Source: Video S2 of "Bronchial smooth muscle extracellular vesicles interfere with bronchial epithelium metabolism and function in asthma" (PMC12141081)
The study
The authors collect small extracellular vesicles (EVs) released by cultured human bronchial smooth muscle cells from severe asthmatic or non-asthmatic donors, add them to primary human bronchial epithelium from non-asthmatic donors, and test what they do to epithelial metabolism, ciliary function and rhinovirus infection.

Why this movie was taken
It illustrates the ciliary beating measurement, here probably in epithelium given non-asthmatic smooth muscle EVs, 6 h after their addition. High-speed videomicroscopy, 40X dry phase objective, 37°C; no fluorescent marker is described for this measurement, so grey levels are image contrast. Single small field (methods: 100x100 pixels; this file is 128x128). Methods state 2 s at 1000 images/s, 2001 images; the file has 2001 frames but only about 401 distinct. No scale bar.

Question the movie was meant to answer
How do the cilia of this epithelium beat, and at what frequency, under this EV condition?

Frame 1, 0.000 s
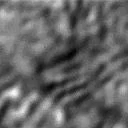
This is the apical surface of a human bronchial epithelium, probably seen face-on, where multiciliated cells normally sit among secretory cells and above basal cells. Each multiciliated cell carries a few hundred motile cilia, several micrometres long. Within each cilium, axonemal dyneins spend ATP to slide neighbouring microtubule doublets, and the axoneme's constraints turn that sliding into bending: a fast effective stroke and a slower recovery stroke. Coordinated across cells, these strokes move mucus, typically at around ten beats per second near body temperature in other airway preparations.

The experiment asks whether small vesicles from smooth muscle, here probably from non-asthmatic donors, alter that beat after 6 h. A link is plausible because beating depends on ATP supply, as well as on calcium and cyclic nucleotide signalling. The vesicles themselves are far too small to see here.

The epithelium carries slender, roughly parallel streaks across part of the field, most likely cilia or clumps of cilia bent along a shared axis, which suggests local alignment. Elsewhere the texture is blotchy, perhaps cilia pointing toward the viewer, out of focus, or cell surface beneath them. Cell borders are not resolved, and a single instant cannot show whether these cilia are beating, in which direction, or how fast.

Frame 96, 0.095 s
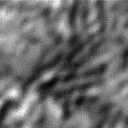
The cilia are beating. The lower-left bundles reach out as long parallel strands at 0.004 and 0.012 s, draw into a compact clump at 0.008 and 0.016 s, and keep alternating, so about ten beats pass in this interval. That is one beat per 9.4 ms of labelled time, about 107 per labelled second; with a view only every 4 ms, a 7 ms beat fits equally well. Both are roughly ten times the 11 or so per second measured in bronchial cells from donors without COPD [PMC8469815]. The labels therefore very probably run faster than real time, and they cannot give the beat in hertz.

The central bundles and those farther right keep time with the lower left, suggesting a shared rhythm, probably aided by hydrodynamic coupling through the fluid around them. Such repetition implies dynein activity switching regularly between sides of the axoneme, with enough ATP to sustain it. The upper-left surface shows no resolvable beat, so it may be non-ciliated cells or cilia out of focus. Stroke direction is unresolved, because the sampling fits a beat running forward or backward.

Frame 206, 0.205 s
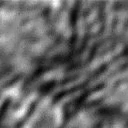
The cilia keep beating, through about twelve more cycles. The lower-left bundles reach out at 0.116, 0.124, 0.144 and 0.152 s and are compact in between, and their shape returns best after 28 ms, which is three beats of 9.4 ms. The splayed arrangement at 0.095 s that comes back at 0.150 s, and the more parallel one at 0.113 s that comes back at 0.168 s, are repeats about six beats apart, or eight if the beat is 7 ms.

The cilia near the upper edge also beat, but not in step: they slip by about 0.4 of a beat against the lower left, while the central and right-hand cilia hold their timing to within a few hundredths of a beat. The shared rhythm therefore spans much of the lower field but not the upper edge. Probably, cells differ slightly in pace and fluid coupling holds close neighbours together; between paired Volvox cells, fluid alone can do this at short distance [PMC4113993]. The upper-left surface stays still, so the motion comes from the cilia rather than tissue drift. Stroke direction remains unresolved.

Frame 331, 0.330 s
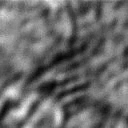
The cilia keep beating without pause, through about thirteen cycles. The lower-left bundles reach out at 0.228, 0.236, 0.256, 0.264, 0.284 and 0.292 s and are compact in between, so whether two moments look alike depends on where in the beat each happens to fall. The central cilia follow the same rhythm and stay within about a tenth of a beat of the lower left; the oblique band they form at 0.226 and 0.309 s is a repeat about nine beats apart.

Other patches run at their own pace. The upper-edge cilia slip by about two thirds of a beat against the lower left, and those at the far left appear to slip by about as much in the opposite sense, although their rhythm is less clean. Probably, dynein switching is set at slightly different rates in different cells, and fluid coupling locks only some of them together. The lower-left streaks shift little in position, as expected of cilia anchored by basal bodies. The upper-left surface remains nearly still.

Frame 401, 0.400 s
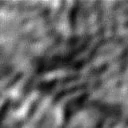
The cilia complete seven or eight more beats, and the upper edge keeps a different pace from the lower field. The upper-edge cilia return to the same shape best after 20 ms, two of their beats, whereas the lower-left and central cilia do so best after 28 ms, three of theirs. Over this interval the upper edge slips by about 0.4 of a beat. Its slender, curved form at 0.330 and 0.377 s and thicker form at 0.353 and 0.400 s are repeats about five beats apart.

The central band shortens and breaks up as its cilia beat, but they stay in step with the lower-left bundles throughout, holding a nearly constant phase. The bundles that separate, blur together and separate again in the lower left are passing through the two ends of the same cycle.

Probably, the dynein-driven pace differs between the upper and lower patches because each cell sets its own ATP supply, calcium and cyclic nucleotide levels, though different mechanical load could do the same. Stroke direction stays unresolved.

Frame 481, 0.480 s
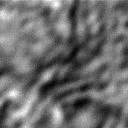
The cilia keep beating, through eight or nine cycles, and the central cilia beat in step with the lower left. Their phase stays fixed relative to the lower-left bundles, and the compact oblique band they form at 0.413 s returns in almost the same shape at 0.467 s, about six beats later. Bands at other moments belong to beats in between, so successive bands give no simple period.

The lower-left bundle reaches farther toward the centre at 0.453 and 0.480 s than at 0.400 or 0.427 s. These are the extended and compact ends of its ordinary beat, which alternate every few milliseconds here, rather than a growing bend. The upper-edge cilia keep their own steady rhythm, returning to shape every 20 ms, or two of their beats, and slip by a further 0.4 of a beat against the lower field.

The locked lower patches probably share fluid tightly enough to keep time, while the upper edge, farther away, does not. Stroke direction remains unresolved.

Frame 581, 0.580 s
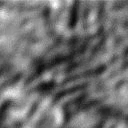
The cilia keep beating, through ten or eleven cycles, and two patches with different paces briefly coincide. At 0.497 and 0.563 s the lower-left bundles show the same gap and the upper clump leans the same way, because about seven beats of each patch happen to fit that interval. Between these moments the upper edge goes on slipping, by about 0.4 of a beat over the whole interval, so the coincidence is not locking. The lower-left bundles meanwhile reach out and become compact many times, for example extended at 0.520 and 0.540 s and compact at 0.524 and 0.544 s.

The central cilia do stay locked to the lower left, within a few hundredths of a beat, although their band is not the same shape each time, perhaps because bend or overlap varies.

The field thus holds both kinds of behaviour: close patches that share one rhythm and a more distant one that drifts past it, as expected if fluid coupling weakens with distance. Sustained beating implies that ATP supply keeps up with dynein, but does not reveal a vesicle effect.

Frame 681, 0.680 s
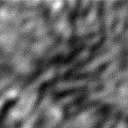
The cilia keep beating, through ten or eleven cycles, and the locking across the lower field begins to loosen. The cilia right of centre move to about a fifth of a beat out of line with the lower-left bundles, while the central cilia stay within a twentieth. The upper edge continues on its own pace, slipping by about a third of a beat and returning to shape every 20 ms, two of its beats.

The lower-left bundles alternate between extended at 0.596, 0.604, 0.624 and 0.632 s and compact in between, so the separations and mergers are ordinary phases of one fast beat. The central band does not return in the same form between 0.613 and 0.680 s.

A slow shift in timing between neighbours that otherwise share a rhythm is what weakly coupled beating would probably produce. In other ciliated epithelia, orderly phase lags make metachronal waves; a lag here could be one, but none can be followed across the field. The bundles deform within nearly fixed territories and the upper-left surface barely moves, consistent with anchored bases. Effective and recovery strokes remain indistinguishable.

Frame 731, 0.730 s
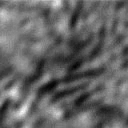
The cilia complete about five beats. The lower-left bundles reach out at 0.700, 0.708 and 0.728 s and are compact at 0.696, 0.704, 0.712 and 0.724 s, so they keep alternating through the interval without a pause. Moments about 8 ms apart fall nearly one beat apart, and for that reason make the bundles look almost still.

The central cilia form their oblique band when the lower-left clump is compact, at 0.696, 0.704 and 0.724 s, and lose it when the bundles extend, at 0.700 and 0.708 s. They are beating at the same pace and in a steady phase relation to the lower left. The cilia right of centre keep the same pace too, but about a fifth to a quarter of a beat out of line with where they started, and the upper edge slips by another quarter beat.

Known airway cilia combine a fast effective stroke with a slower recovery, sometimes with a rest. Those parts cannot be assigned here, because only about two views fall in each beat and bending toward or away from the viewer would hide motion.

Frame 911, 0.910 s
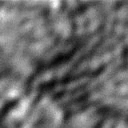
The cilia keep beating, through about nineteen cycles, while the timing between neighbouring patches shifts. The lower-left bundles reach out and become compact again and again, for example extended at 0.756, 0.792 and 0.848 s and compact at 0.760, 0.796 and 0.852 s. Their arrangements at 0.730 and 0.760 s do return at 0.850 and 0.880 s, about thirteen beats later.

The central cilia, in step with the lower left at the start, slip by about 0.4 of a beat by 0.910 s, which is why their band can accompany a compact lower clump at one time and extended bundles at another. The cilia right of centre stay about a quarter beat off for most of the interval and then begin to realign. The lower-left rhythm itself weakens briefly near the end, so its bundles may be less well synchronised then, or bend differently.

Phase slips between patches that otherwise lock fit weak coupling; they are also seen between paired Volvox cells that interact only through fluid [PMC4113993]. The still upper-left surface and fixed territories suggest stable anchorage. Nothing suggests that beating is failing, so dynein is probably still well supplied with ATP.

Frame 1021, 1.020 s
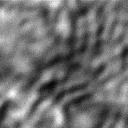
The cilia keep beating, through about twelve cycles, and the patches continue to re-time themselves. The lower-left bundles are extended at 0.928, 0.948, 0.956 and 0.976 s and compact in between; the long array at 0.928 s that returns at 0.983 s is about six beats later.

The central cilia slip by roughly another third of a beat against the lower left, so their strong oblique band fades as a timing mark: where it falls in the neighbours' cycle is changing. The cilia right of centre, by contrast, come back into line with the lower left. The upper-edge cilia keep a clear rhythm of their own, returning to shape best after 20 ms, two of their beats, and slip by about three quarters of a beat.

Slips in one patch while another re-locks suggest that coupling between cells is just strong enough to hold similar paces together part of the time. Small changes in each cell's dynein drive could tip the balance, but the movie does not measure them. The still upper-left surface again rules out tissue drift.

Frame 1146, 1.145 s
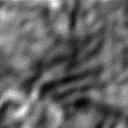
The cilia keep beating, through about thirteen cycles, and the central cilia come back toward step with the lower left. The lower-left bundles reach out in long parallel strands at 1.040, 1.060, 1.068 and 1.088 s and are compact at 1.036, 1.044, 1.064 and 1.084 s. The extended posture of 1.041 s is met again at 1.124 s, about nine beats later, and at 1.145 s, about eleven beats later; in between the bundles shorten and reach out repeatedly, so they do not stay extended after 1.124 s.

The central cilia slip by a further sixth of a beat. That brings their total slip close to one whole beat, so their timing again nearly matches the lower left. The cilia right of centre stay in line throughout, and the upper edge slips by over half a beat.

Patches that lose step, slip and meet again at the same phase behave like oscillators of nearly equal pace that are only loosely tied, probably through the fluid. The stationary upper-left surface shows that the bending is ciliary; nothing here isolates a vesicle effect.

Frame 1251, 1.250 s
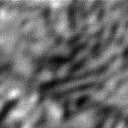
The lower-left cilia keep a regular rhythm, through about eleven beats. Their bundles are extended at 1.164, 1.172, 1.184, 1.192, 1.212 and 1.220 s and compact at 1.160, 1.168, 1.176 and 1.180, 1.188, 1.208 and 1.216 s. The long strands at 1.145 s and again at 1.198 s, and the compact clump at 1.162 s and again at 1.215 s, are repeats about six beats apart, with the other beats passing in between.

The cilia right of centre hold their timing against the lower left to within about a twentieth of a beat. The central cilia do not: their own rhythm weakens and they slip by about 0.4 of a beat, so their band can appear with either lower-left posture. The upper edge slips by about 0.3.

The strands are not copied exactly from beat to beat, so cilia probably bend or overlap a little differently each time even though dynein switching stays well timed. Coupling evidently holds the right-hand and lower-left patches together while the central one lets go. Stroke direction stays unresolved.

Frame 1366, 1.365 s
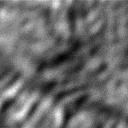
The cilia keep beating, through about twelve cycles. The lower-left bundles reach out at 1.296, 1.304, 1.324, 1.332 and 1.352 s and are compact in between, with an especially strong return of shape after 28 ms, three beats. Several patches nearly coincide at 1.308 and 1.365 s: the lower-left bundles, the central band and the short, thick upper bundle all look alike, about six beats apart.

That coincidence is passing. The central cilia slip by about 0.4 of a beat over the interval and the upper edge by about half, whereas the cilia right of centre stay in line with the lower left. Weakly coupled patches of similar pace would meet in this way.

Cilia at the far left open from a compact patch into parallel streaks by 1.346 to 1.365 s. They probably pass through the open part of their own beat, or overlap differently, rather than move their anchored bases, because the upper-left surface stays still. Stroke direction remains unresolved.

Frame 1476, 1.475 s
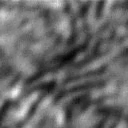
The cilia keep beating, through about twelve cycles. The lower-left bundles reach out at 1.380, 1.388, 1.408, 1.416, 1.436 and 1.444 s and are compact in between, and the best return of shape again comes after 28 ms, three beats. A strand beside them that seems to vanish and reappear over tens of milliseconds is being met at different points of this faster cycle, and its angle still differs from beat to beat, so bend shape or overlap probably varies.

Right of centre, cilia line up as long parallel strands at 1.457 and 1.475 s, longer than at 1.365 s, while their timing stays within about a tenth of a beat of the lower left. They probably lie flatter or overlap differently while their bases stay put. The central cilia are out of step with the lower left and shift by up to a sixth of a beat, and the upper edge slips by a third.

One rhythm thus holds the lower-left and right-hand patches together, while the central and upper ones follow their own timing. Stroke direction remains unresolved.

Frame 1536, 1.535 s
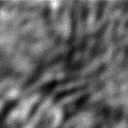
The lower-left cilia beat on through six or seven cycles without pausing. The bundles stretch into a long oblique strand at 1.484 s, are compact again at 1.488 s, and reach out once more at 1.492, 1.500, 1.512, 1.520 and 1.528 s, with compact postures at 1.496, 1.504, 1.516 and 1.524 s. Moments 10 ms apart fall almost exactly one beat apart, so they catch the clump in nearly the same posture and make it seem to rest after a single excursion.

The strand at 1.484 s is unusually long and joins the bundle below it, so that beat may have brought neighbouring cilia into line, or bent them flatter, more than others did.

The cilia right of centre form sharp parallel rows by 1.525 s and stay about a tenth of a beat out of line with the lower left. The central cilia remain about a third of a beat off, in a steady relation, so they share the pace without sharing the phase. The upper-left surface stays still. Strokes remain unassigned.

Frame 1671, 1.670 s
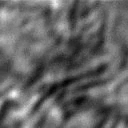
The cilia keep beating, through about fourteen cycles. The lower-left bundles reach out at 1.540, 1.548, 1.568, 1.576, 1.596, 1.604, 1.624 and 1.632 s and are compact in between, so the run of compact views from 1.535 to 1.602 s does not mean a rest. The long strand at 1.670 s resembles the one at 1.485 s, about twenty beats earlier.

The central cilia return to step. About a third of a beat out of line with the lower left at first, they slip until their phase matches again by the end of the interval; their rhythm weakens during the change. The band they form at 1.558 and 1.648 s therefore belongs to different phase relations and gives no period. The cilia right of centre stay closely in line, and the upper edge slips more slowly than before, by about a fifth of a beat.

Probably, small changes in pace let fluid coupling recapture the central patch while dynein-driven bending stays active everywhere. The upper-left surface remains still, and stroke direction is unresolved.

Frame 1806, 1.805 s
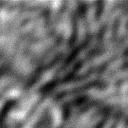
The lower-left cilia hold a steady rhythm, through about fourteen beats, and the central and right-hand cilia now keep time with them. The bundles are extended at 1.680, 1.700, 1.708, 1.728 and 1.736 s and compact in between. The reach toward the central cilia seen at 1.715 s returns at 1.782 s, about seven beats later, and the steep upper bundle looks alike at 1.692 and 1.760 s.

The central cilia stay locked to the lower left with almost no slip, and those right of centre stay within a few hundredths of a beat. The central band is still not equally strong each time, and its cilia stand in steeper parallel rows by 1.805 s, so bend or overlap varies although timing does not. The upper edge slips by only about 0.14 of a beat, much less than earlier, so its pace has moved closer to that of the lower field.

Probably, local dynein switching stays regular and the patches happen to run at close enough paces for weak coupling to hold them. Stroke direction remains unresolved.

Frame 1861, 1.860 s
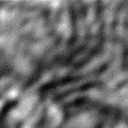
The cilia complete about six beats, and the lower field moves as one. The lower-left bundles are extended at 1.824, 1.832, 1.852 and 1.860 s and compact at 1.808, 1.820, 1.828, 1.848 and 1.856 s. Their shapes at 1.832 and 1.860 s are among the closest matches in the recording so far, 28 ms or three beats apart (four, if the beat is 7 ms).

Right of centre, the steep rows are gone by 1.814 s, and a long, shallow strand forms at 1.832 s, breaks by 1.842 s, rejoins at 1.851 s and breaks again by 1.860 s. Repeats about 19 ms apart are close to two beats of this rhythm, and these cilia stay in phase with the lower left, so no mixture of opposite strokes is needed, although overlap may shape the strand. The central cilia are locked as well, and the upper edge slips by only about an eighth of a beat.

Shared timing over several bundles probably reflects fluid coupling between cells of nearly equal pace. The upper-left surface stays still, so the changes remain ciliary.

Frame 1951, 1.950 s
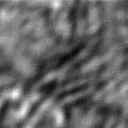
The cilia keep beating, through nine or ten cycles, and several patches return to shape together. The lower-left clump runs into the strands to its right at 1.860 and 1.888 s and stands compact at 1.876 and 1.904 s; the central band and the steep upper cilia also match closely at these last two times. The 28 ms between them is three beats of the common rhythm (four, if the beat is 7 ms), because the bundles extend and shorten in between, at 1.880 and 1.884 s for instance.

The central and right-hand cilia stay locked to the lower left throughout. The upper edge, slightly different in pace, slips by only about a quarter of a beat over the interval, so it too comes round almost together with the others for a few beats. The later lengthening and isolation of the clump are ordinary phases of the beat.

Matching of this quality means dynein-driven bending repeats very similarly from beat to beat, and that patches of close pace can stay nearly aligned under weak coupling. The upper-left surface stays still.

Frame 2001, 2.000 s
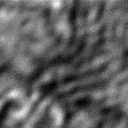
The cilia are still beating at the end of the recording, through about five more cycles, with no sign of failing, so dynein probably remained supplied with ATP throughout. The lower-left bundles reach out at 1.956, 1.964, 1.972, 1.984 and 1.992 s and are compact at 1.960, 1.968, 1.980, 1.988 and 1.996 s. Their rhythm, one beat per 9.4 ms of labelled time, or 7 ms on the other reading, is the same as at the start.

The central cilia, alternating between steep and obliquely curved at 1.975, 1.983, 1.992 and 2.000 s, follow the same rhythm and stay in step with the lower left; overlap of bundles may add to the change. The cilia right of centre are in step too.

Overall, the lower field shares one regular rhythm with occasional slips, and the upper edge runs at a slightly different pace. The labels cannot turn that rhythm into hertz, because 107 or more beats per second would be about ten times any plausible airway rate. Stroke direction and vesicle effect remain unresolved.

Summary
Multiciliated airway cells move mucus with cilia that bend as axonemal dyneins spend ATP to slide microtubule doublets; basal bodies anchor each cilium. In this epithelium the cilia beat throughout, without visible failure: motion is as strong at the end as at the start. The lower-left bundles alternate between a compact clump and long strands within nearly fixed territories, about 214 times in the file, or one beat per 9.4 ms of labelled time (7 ms, or about 287 beats, fits the sampling equally well). Cilia right of centre share this rhythm almost throughout, apart from a quarter-beat shift at about 0.7 to 0.9 s. The central cilia share it too, but slip by about two beats between about 0.85 and 1.65 s and are in step before and after. Upper-edge cilia run at a pace 3 to 4% different and slip by about nine beats in all, more slowly after 1.5 s. Patches of similar pace loosely coupled through fluid would probably behave this way. The upper-left surface shows no resolvable beat and does not shift, so tissue drift does not explain the motion. Sustained beating implies adequate ATP, but the movie does not measure it.

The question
The movie answers how the cilia beat better than how fast. They beat steadily and continuously, with one rhythm over much of the lower field and local departures from it. The frequency in hertz cannot be read: the slowest beat that fits the frames is 107 per labelled second, about ten times the 11 or so per second measured in bronchial cells from donors without COPD [PMC8469815]. The labels therefore very probably do not follow real time. If they run ten times too fast, the beat would be about 11 or 14 per second, but that factor is a guess. Rates of 12 to 21 or 33 per labelled second come from comparing moments several beats apart. Effective and recovery strokes could not be assigned, because the sampling fits a beat running in either direction. With uncertain clocks, uncertain file identity and one field per condition, no vesicle effect can be judged.

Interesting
Neighbouring patches lock, slip and lock again. The central cilia leave and rejoin the lower-left rhythm, while the upper edge drifts past it. Fluid alone can couple paired Volvox cells in this way, with slips as distance grows [PMC4113993]. I am confident of the slips and unsure of their cause; different cell pace, load or overlap could contribute. Recording at a true, known frame rate, with bead tracking and altered fluid viscosity, would test it.

The lower-left cilia seem to move unevenly within each beat. Averaged over all beats, their shape hardly changes for about a third of the cycle, near the compact posture, and changes faster in the rest. This could be a rest or slow recovery between faster strokes. Confidence is moderate, since bending toward the viewer also hides motion; side views would decide.

The upper-left surface stayed still beside beating cilia. It may be secretory or other non-ciliated cells, immotile cilia, or cilia out of focus. I am confident of the stillness, not of the identity. Focal stacks, then acetylated tubulin and MUC5AC staining of the same field, would distinguish these.

